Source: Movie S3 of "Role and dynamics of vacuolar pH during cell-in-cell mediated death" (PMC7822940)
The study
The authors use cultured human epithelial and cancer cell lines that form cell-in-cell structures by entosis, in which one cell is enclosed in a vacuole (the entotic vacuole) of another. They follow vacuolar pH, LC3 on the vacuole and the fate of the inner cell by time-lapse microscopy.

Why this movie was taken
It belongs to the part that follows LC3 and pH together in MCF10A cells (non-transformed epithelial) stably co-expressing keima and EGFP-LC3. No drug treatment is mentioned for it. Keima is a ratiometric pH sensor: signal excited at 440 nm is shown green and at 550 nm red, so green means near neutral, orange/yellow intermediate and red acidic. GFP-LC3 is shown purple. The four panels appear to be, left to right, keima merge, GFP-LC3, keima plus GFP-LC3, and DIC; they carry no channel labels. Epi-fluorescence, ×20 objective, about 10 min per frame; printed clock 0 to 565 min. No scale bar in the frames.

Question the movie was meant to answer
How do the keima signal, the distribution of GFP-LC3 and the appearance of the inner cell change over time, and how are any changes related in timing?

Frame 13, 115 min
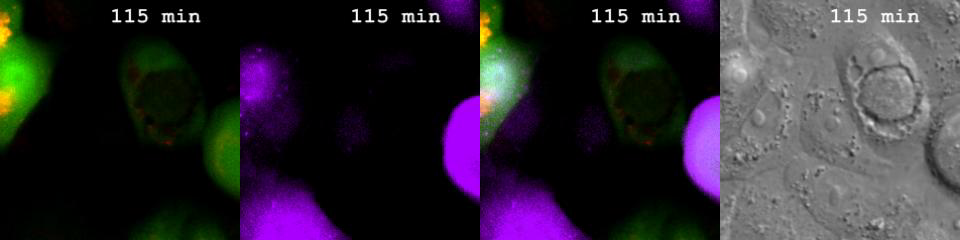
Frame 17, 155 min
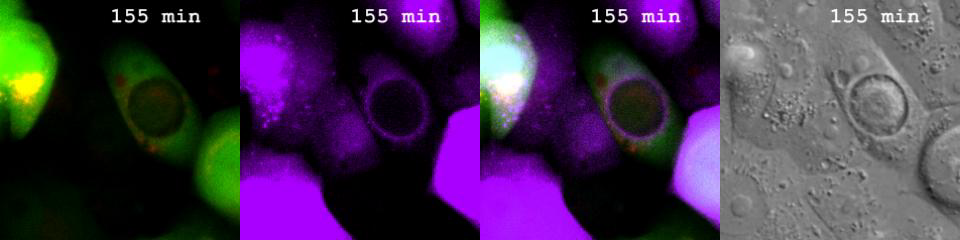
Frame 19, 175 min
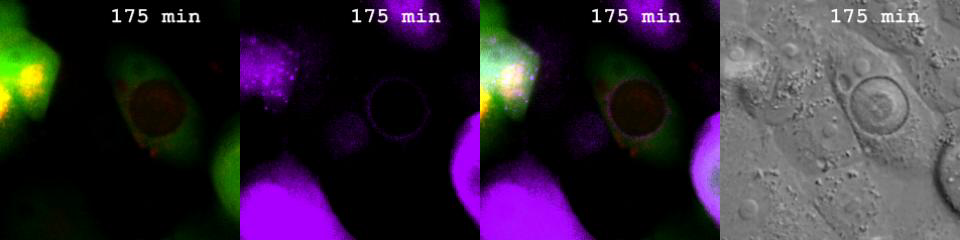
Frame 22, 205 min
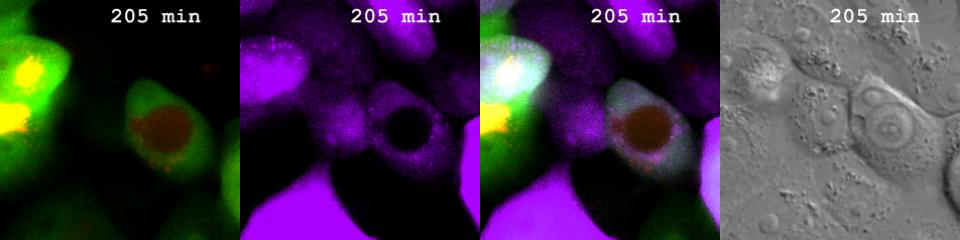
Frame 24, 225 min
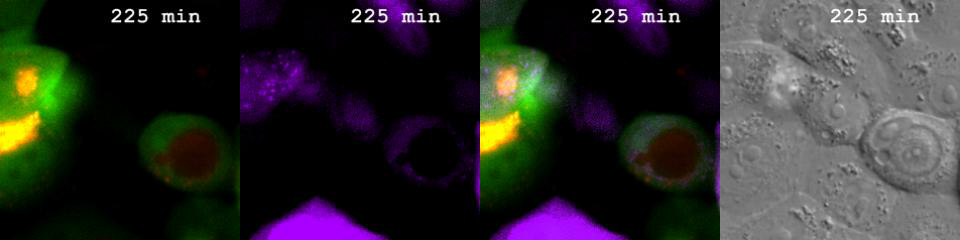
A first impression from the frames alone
The inner cell turns abruptly from opaque to pale, with a visible nucleus, as LC3 coats the vacuole. Frames: the dense, textured inner cell shows a concentric inner outline at 155 min and pale contents with a sharp nucleus-like centre by 165 min. It also fills the vacuole. Keima shifts toward acid in the same 10-20 min. Inference: this looks like swelling and loss of membrane integrity or of cytosolic pH control, so the moment of death may coincide with the LC3 coat. If inner-cell permeabilization came first, released contents or ion shifts could help trigger LC3 rather than LC3 triggering death. Order is unresolved at 10 min spacing.

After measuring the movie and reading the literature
Engulfed cell turns pale before turning acid
In one filmed cell swallowed by another, the fluid gap around it closed and it turned pale with a visible nucleus in the same 10-20 minutes that the marker LC3 coated its compartment, and it became clearly acid after that; whether it was already dying at that point was not tested.

What is not tested comes first. The movies carry no death dye or leakage marker, and frames are 10 min apart. Death, permeabilisation and cause are inference, and everything about LC3 timing here rests on 1 cell.

The observation holds in that cell. At 145 min it is a dense ball in fluid; at 155 a concentric inner outline appears; by 165 it is a pale disc with a nucleus, filling the vacuole. The dark rim shallows from 0.17 of inner-cell signal to 0.62 and 0.73. Neighbour DIC texture stays at 8.7, 8.6, 8.3, so the stage was not refocused. Some measurements go against the reader's wording: the rim was also shallow at 115 min, fine DIC contrast does not fall, and DIC-edge area does not grow. Swelling is not shown.

The LC3 ring also first appears at 155 min. A display-gain step exaggerates it, but frames 16 and 19 at similar gain show no ring and a ring. Pallor and LC3 thus share one interval.

Acidification is later than the reader wrote. The R/G rise at 155 is small and confounded by the gain step. R/G is clearly above baseline at 165 (1.02 against 0.40-0.58), and green relative to host leaves its earlier range only at 175 (0.29), reaching 0.18 at 195. A red patch inside the cell keeps its place to 175 and has blended by 185, against sudden gross mixing at 155.

Across the other five movies, the pale-plus-acid change is clear in 1 (S1, one cell, hourly frames, no LC3), and none shows it together with an LC3 coat. S6 counts against: a live green inner cell looks pale and gap-free with a visible nucleus, then rounds again. Pallor alone is not death.

The paper pictures this state in Fig. 3A's LC3 panel (by eye frame 18) and puts 'entotic death' in a panel resembling 405-425 min, although labelled only 20 min later; labels and movie clock disagree. The authors report 20% of events with LC3 only after death and 6.7% without death, so the relation varies.

LC3 just before or during inner-cell killing in MCF10A is established, and the authors already raise inner-cell signals and osmotic change. What is left is a finer sequence in 1 cell: gap loss and pallor with LC3, then clear acidification. Early entotic death is the best reading (0.5), a reversible shape change in a still-living cell the main rival (0.36).

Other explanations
1. Reversible change of shape and volume: host flattening or withdrawal of vacuole fluid around a living inner cell, with death later. For: S6, 1 live cell, shows and reverses the look; Fig. 3A's 000' panel seems to show a pale nucleated cell labelled internalised; rim shallow at 115 min; no growth of DIC-edge area. Against: no reversal here, and acidification follows. Probability 0.36; may coexist with the main reading.

2. Permeabilisation or osmotic shift first, triggering LC3. For: the optical change is no later than the ring; authors cite osmotic induction of LC3. Against: LC3 is no later than the optical change; pH collapse trails; LC3 is described just before killing elsewhere. Probability 0.1.

3. Refocus or display artefact. For: gain step at frames 17-18, which inflates ring brightness and confounds R/G at 155 min. Against: steady neighbour texture; ring present at matched gain. Probability 0.04.

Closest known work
PMC7822940 (source; opened): same cell, LC3 then acidification then death; places death well after the optical change and does not discuss that change.

PMC9082624 (opened by passages): nearest independent paper. MCF10A with GFP-LC3A; transient LC3 on entotic vacuoles just before, also worded 'during', inner-cell killing; blocked by BafA1; LAMP1 arrives before LC3. No keima, and no account of pallor or gap loss in the passages read; its figures were not viewed, so its DIC panels may show it. It cites Florey 2011 (PMC3223412) and Florey 2015 (PMC4502810), not opened.

PMC6796845 (opened by passages): review; no such timing in the passages read.

Abstracts only: PMC12128658 (osmotic imbalance, TECPR1), PMC13144738 (calcium leak and LC3).

Left as new: only the fine sequence in 1 cell, gap loss and pallor within the LC3 interval, clear acidification after it.

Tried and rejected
Refocus: neighbour DIC texture steady. LC3 ring as pure gain artefact: frames 16 and 19, at similar gain, differ. Swelling: edge-based area flat (1776, 1558, 1764 px) while rim-based radius rises, so not claimed. Loss of texture: high-pass contrast does not fall. R/G rise at 155 min: confounded by the gain step (host R/G also rises). Red-disc area after frame 19: varies with gain and host shape, not used. Texture stability after 165 min as proof of arrested movement: a clearer nucleus would also raise it; frame 20 (0.66) and frame 21 (0.27, probably a tracking jump) go against it.

